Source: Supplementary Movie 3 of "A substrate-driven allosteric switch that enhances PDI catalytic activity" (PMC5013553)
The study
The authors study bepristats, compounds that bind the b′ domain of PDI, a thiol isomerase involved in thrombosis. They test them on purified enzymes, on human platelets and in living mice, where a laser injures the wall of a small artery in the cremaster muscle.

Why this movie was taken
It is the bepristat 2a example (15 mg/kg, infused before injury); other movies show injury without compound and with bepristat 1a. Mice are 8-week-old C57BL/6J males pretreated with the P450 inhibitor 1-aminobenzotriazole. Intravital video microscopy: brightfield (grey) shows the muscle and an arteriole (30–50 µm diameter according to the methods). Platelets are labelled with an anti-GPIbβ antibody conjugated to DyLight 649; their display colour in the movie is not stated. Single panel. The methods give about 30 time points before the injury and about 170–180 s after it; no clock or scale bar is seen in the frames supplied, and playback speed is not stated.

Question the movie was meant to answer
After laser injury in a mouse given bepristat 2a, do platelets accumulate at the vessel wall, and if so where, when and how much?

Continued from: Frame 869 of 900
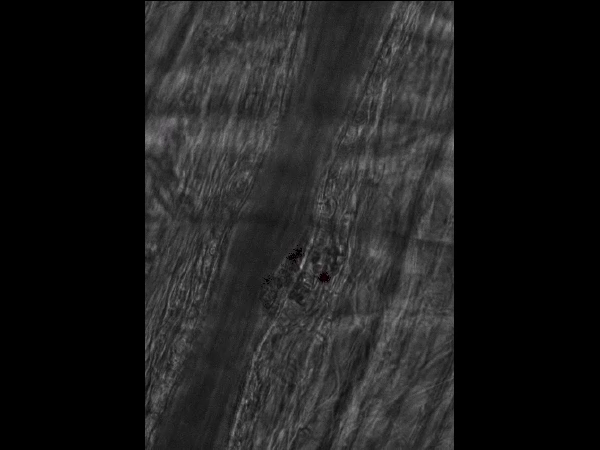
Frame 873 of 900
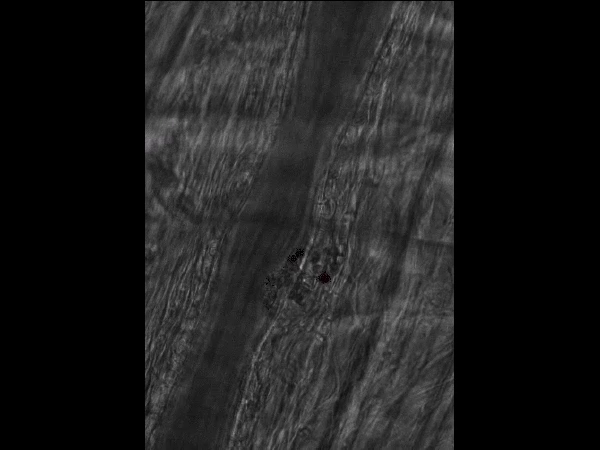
The wound neither gains nor loses platelets clearly over this short interval, so capture and loss look roughly balanced at a low level. The corner keeps its modest two-part anti-GPIbβ deposit along the wall: it loosens briefly, then tightens again into two adjoining clumps. At the exposed tip, the few specks almost vanish and then return to about the same place. The surrounding muscle shifts and softens at that moment, probably from breathing or a twitch, so the same platelets could have moved out of focus and back.

That reading is uncertain, because many earlier tissue shifts of this kind left the tip, corner and outer deposits about as strong on average as in the moments around them. Brief detachment and reattachment of one or two platelets, or signal hovering at the display threshold, would look the same with so few specks. The tip's earlier larger losses therefore still count as probable shedding. The outer deposit and arteriole width are steady, and the lumen stays open.

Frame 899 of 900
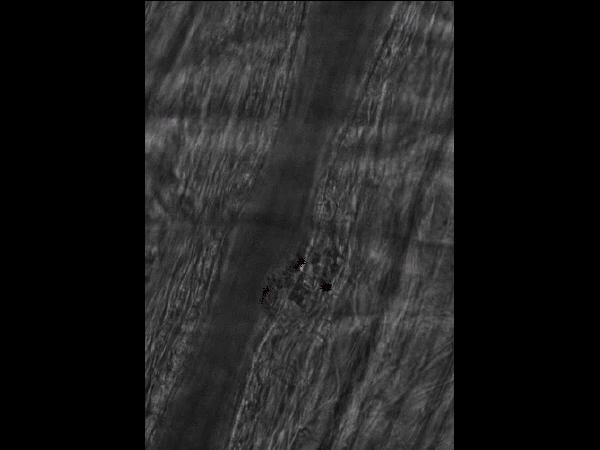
The recording ends with platelets still binding the wound but not consolidating into a thrombus. At the exposed tip, anti-GPIbβ specks gather briefly, thin out, then build again into a small, denser cluster on the side facing the blood. The corner deposit keeps its patch for most of the interval, briefly strengthening together with the tip, and loosens along the shoulder, then shows a smaller core with a few trailing specks at the end. In that last frame the tissue shifts and softens and the outer deposit dims by more than the corner does, so the corner's final contraction cannot be taken as lost platelets. The tip's build-up starts earlier, while the outer deposit is steady, and is better supported. Fresh capture and re-capture of shed platelets both remain possible there.

Across the movie, adhesion persists while retention repeatedly fails, and the lumen stays open. In the study's untreated example, by contrast, platelets pile into one large mass that still fills part of the lumen at the end. With bepristat 2a present, poor integrin-mediated cohesion is a plausible cause, but the laser damage and constriction also differ between the two vessels, so attribution to PDI blockade needs measurements from many injuries.

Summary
Endothelium normally keeps passing platelets quiet. Known work shows that injury makes endothelium and bound platelets secrete PDI, which is needed for platelet and fibrin accumulation in this model [PMC5321760]. At frame 1 the arteriole is intact, without anti-GPIbβ deposits. At about frame 33 the laser disrupts one wall, and the vessel narrows to about a quarter to a half of its width, probably by smooth-muscle contraction; it recovers to about 60% by frame 381 and changes little after. Platelets first build a sizeable cluster on the blood-facing wound, which is lost whole between frames 103 and 105. A thin rim forms by 149 and breaks up by 153. Platelets then repeatedly gather at the shoulder and slide toward the tip, and from about 480 collect where the bulge meets intact wall, probably its upstream side. That corner deposit peaks around 495 and 540, falls to specks by 575, rebuilds to its strongest at about 661, and declines by 755. At frame 899 small clusters remain at corner and tip. A separate deposit outside the lumen persists but slowly dims. Adhesion continues, some platelet-platelet cohesion occurs, but retention fails repeatedly and the lumen stays open.

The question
Yes: platelets accumulate at the injured wall, but the blood-facing deposits are small and transient. If the recording covers 180 s after injury at an even rate (about 0.2 s per frame), the first cluster is lost about 15 s after injury and the corner is fullest at about 130 s. In the study's untreated movie, platelets grow into one mass whose peak area is about 45 times the largest blood-facing deposit here, and about two thirds of that area remains at the end; this assumes the movies share a display scale. In the bepristat 1a movie, a large early mass is swept off by about frame 109 and does not rebuild. Both drug examples therefore fail at retention. The caution is that these are single injuries: here the wound is ragged and the vessel constricts far more than the untreated one, which narrows by only about a fifth to a third. The movie cannot by itself show that bepristat 2a caused the poor retention.

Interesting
First, deposits leave in two ways: whole, as at frames 103–105, or piecemeal, as the corner does. Loss of a whole mass points to weak anchoring to the wall, piecemeal loss to weak platelet-platelet bonds. I am confident of the two patterns and unsure of the causes. Labelling fibrin and P-selectin while tracking shed platelets downstream could separate them.

Second, the corner retains more platelets than the exposed tip, and signal tends to move from shoulder to tip. Lower shear or locally activated endothelium in the corner could explain this, with the tip catching what is shed. I am fairly confident of the pattern, but flow direction is only inferred from trailing tails. Flow mapping around the bulge would test it.

Third, the deposit outside the original lumen outlasts the blood-facing clusters. It builds up over roughly 30 frames after the injury, which favours trapped or leaked platelets over autofluorescent burned tissue, although focus sharpened then too. By the end its signal is under half its early level, through dye fading, focus or real loss. Injuries without labelled antibody or in platelet-depleted mice could decide.

